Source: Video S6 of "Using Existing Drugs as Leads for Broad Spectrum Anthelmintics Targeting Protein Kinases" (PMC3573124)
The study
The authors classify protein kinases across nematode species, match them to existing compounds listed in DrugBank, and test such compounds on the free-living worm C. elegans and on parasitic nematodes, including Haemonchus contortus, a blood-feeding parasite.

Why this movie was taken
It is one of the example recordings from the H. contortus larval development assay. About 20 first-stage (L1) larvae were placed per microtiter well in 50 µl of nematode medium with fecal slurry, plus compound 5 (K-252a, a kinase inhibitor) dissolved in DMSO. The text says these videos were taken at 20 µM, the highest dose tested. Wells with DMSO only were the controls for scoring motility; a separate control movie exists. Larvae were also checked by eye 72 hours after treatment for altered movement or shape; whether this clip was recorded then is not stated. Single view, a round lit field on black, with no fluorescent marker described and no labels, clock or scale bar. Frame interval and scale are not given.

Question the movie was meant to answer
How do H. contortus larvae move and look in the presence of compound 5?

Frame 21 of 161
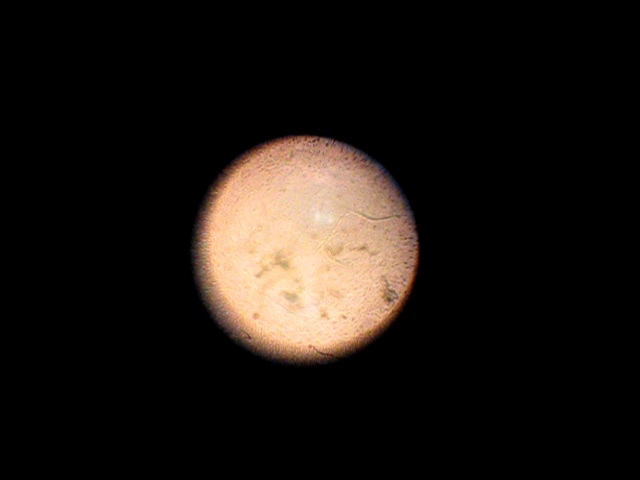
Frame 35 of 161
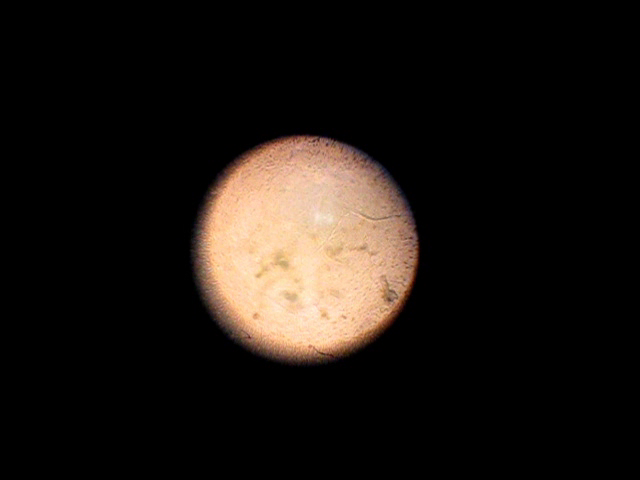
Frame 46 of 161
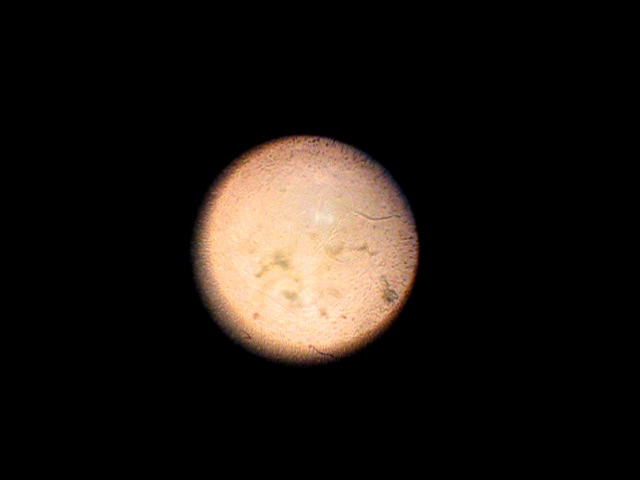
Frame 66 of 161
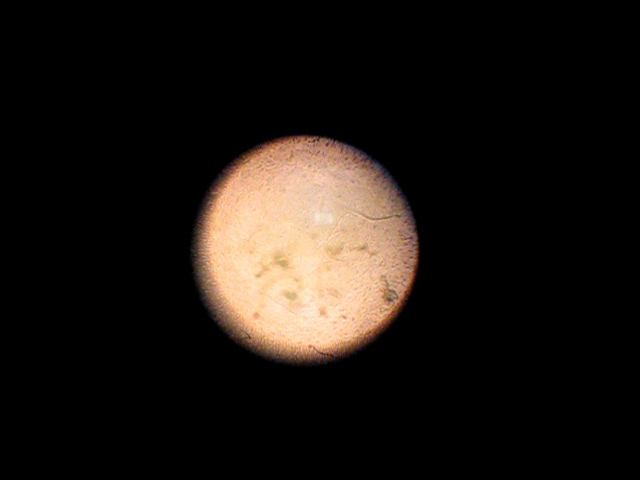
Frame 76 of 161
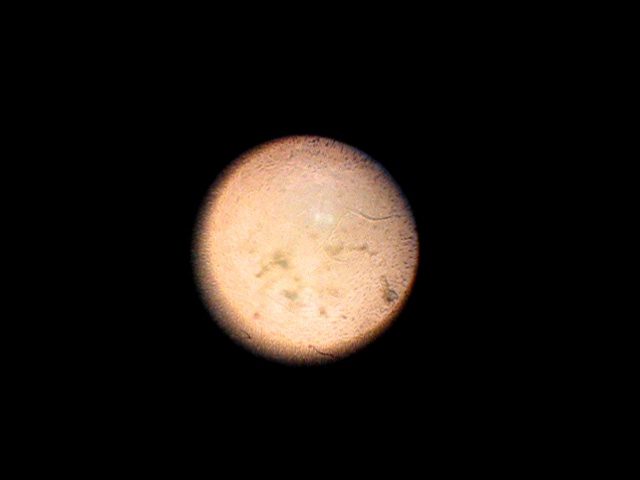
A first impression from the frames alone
One probable larva bends very slowly, reverses, and overshoots its first posture under compound 5. Seen: the free part curls slightly toward the clump until about frame 66, holds, then swings outward from about frame 100. It passes its starting posture and ends about three body widths from its most curled position, while the slurry piece beside it stays put. Passing the start posture argues against simple elastic return. Inference: a larva keeps weak, slow muscle drive without alternating strokes or a travelling wave, so compound 5 would be slowing movement here, not abolishing it. A dying larva, or a strand pushed by something hidden, remains possible.

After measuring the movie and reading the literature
Drugged parasite larvae: one slow reversing movement
In one well where a kinase inhibitor had nearly stopped the parasitic worm larvae, one thin worm-like body slowly swings one way, pauses, then swings back past its starting point, most likely leftover movement of a nearly paralysed larva, although a strand pushed by a hidden neighbour would look much the same.

The test that matters most for a living larva, whether this body changes shape, came out mostly against it. A rigid arc allowed to turn and slide fits the movement about as well as the tracing allows. The other deciding tests, anatomy, touch and recovery, cannot be run on this clip.

What is seen is clear. In the well with K-252a, one thin arc beside a piece of slurry turns toward the clump until about frame 66, holds, reverses near frames 85-95 and swings outward to the end. Its angle, 16 px from the clump edge, goes from 47.5 to 38.7 to 65 degrees, while a fixed line varies by 0.34 degrees s.d.. It finishes about 7-8 px past its start, more than two larval widths. The frame does not drift and adjacent slurry stays within 0.15 px. The first reader's description holds for this one body and one reversal, apart from a slightly late turning point.

What it means is less clear. Its width matches control larvae, lines above the clump shift as if more body lay there, and there is a small misfit to rigid motion mid-swing. I still favour a nearly paralysed larva, at about 60%. But its inner end also moves, and the apparent order of movement along the body is reproduced by the rigid model. A strand or dead larva pushed by a hidden neighbour is a serious rival, at about 30%. Either way something alive is probably still moving slowly: the same threshold finds 8 moving regions here, although one larva could give several.

At a 20-frame lag 0.12% of the central field changes, against 7.45% in the control, 5.6% with compound 8 and 0.00% with compound 6. Frame rates are unknown, so this is a rough contrast. The compound 6 well also has a line that shifts about 3 px slowly. The curl and overshoot itself was seen in 0 of 3 other H. contortus movies measured. With one treated well, the clip cannot show that compound 5 causes this slow pattern, or tell slowing from dying.

The paper reports a MIC90 of 1.3 uM and offers this clip as an example at 20 uM; the passages read do not describe leftover movement. The figures opened do not show the assay, and Figure S4 was unavailable. Partial motility loss under related inhibitors is published. This is a real but ordinary movement: a small reminder that a low motility score need not mean every larva is dead.

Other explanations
1. Strand, shed sheath or dead larva turned and slid by a hidden live neighbour: about 30%. For: rigid fit; other faint movers nearby; other clumps shift by 0.5-0.9 px. Against: the touching clump's right half and the slurry stay still. It would still need a live larva.
2. A dying larva's last movements: a version of the 60% reading; cannot be told apart here.
3. Flow, focus or stage drift: about 5%. Against: still neighbours; movers act at different times.
4. Elastic return: under 5%; it ends well past its start.
5. Compression: under 2%; early frames are blurred, but the motion spans over 100 frames.

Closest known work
Nearest: PMC3573124 (source, opened): same clip; reports compound 5 reducing motility by 90% at 1.3 uM. Left as new: only a description of one slow reversing body.
PMC8308827 (passages read): staurosporine, related to K-252a, lowers H. contortus L4 motility, IC50 2.37 uM after 1 day. Same species and inhibitor family; differs in compound, stage and lack of single-worm description in the passages read.
PMC5499055 (passages read): SNS-032 and AG-1295 partly inhibit H. contortus xL3 motility, AG-1295 with coiled larvae in 5 s videos. Same kind of partial inhibition; differs in compounds, stage and posture.
PMC8080662 (term search only): kinase inhibitor survey; no passage on K-252a or staurosporine was returned.

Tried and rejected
My first report claimed a changing bend and a base-to-tip delay. A full rigid-motion model reproduces both nearly as well, so both are withdrawn. Earlier rigid fits were too short or too restricted in sliding. A pinned inner end: rejected. Drift and repeated frames: none. Clump dragging the body: rejected. Field-change speed: rough only; S5 shifts as a whole late in the clip and frame rates may differ. The moving-region count merges active larvae (most of S5 is one region), so it is a positive check of the method rather than a larva count. Tip trace in early frames: a second line lies close by.

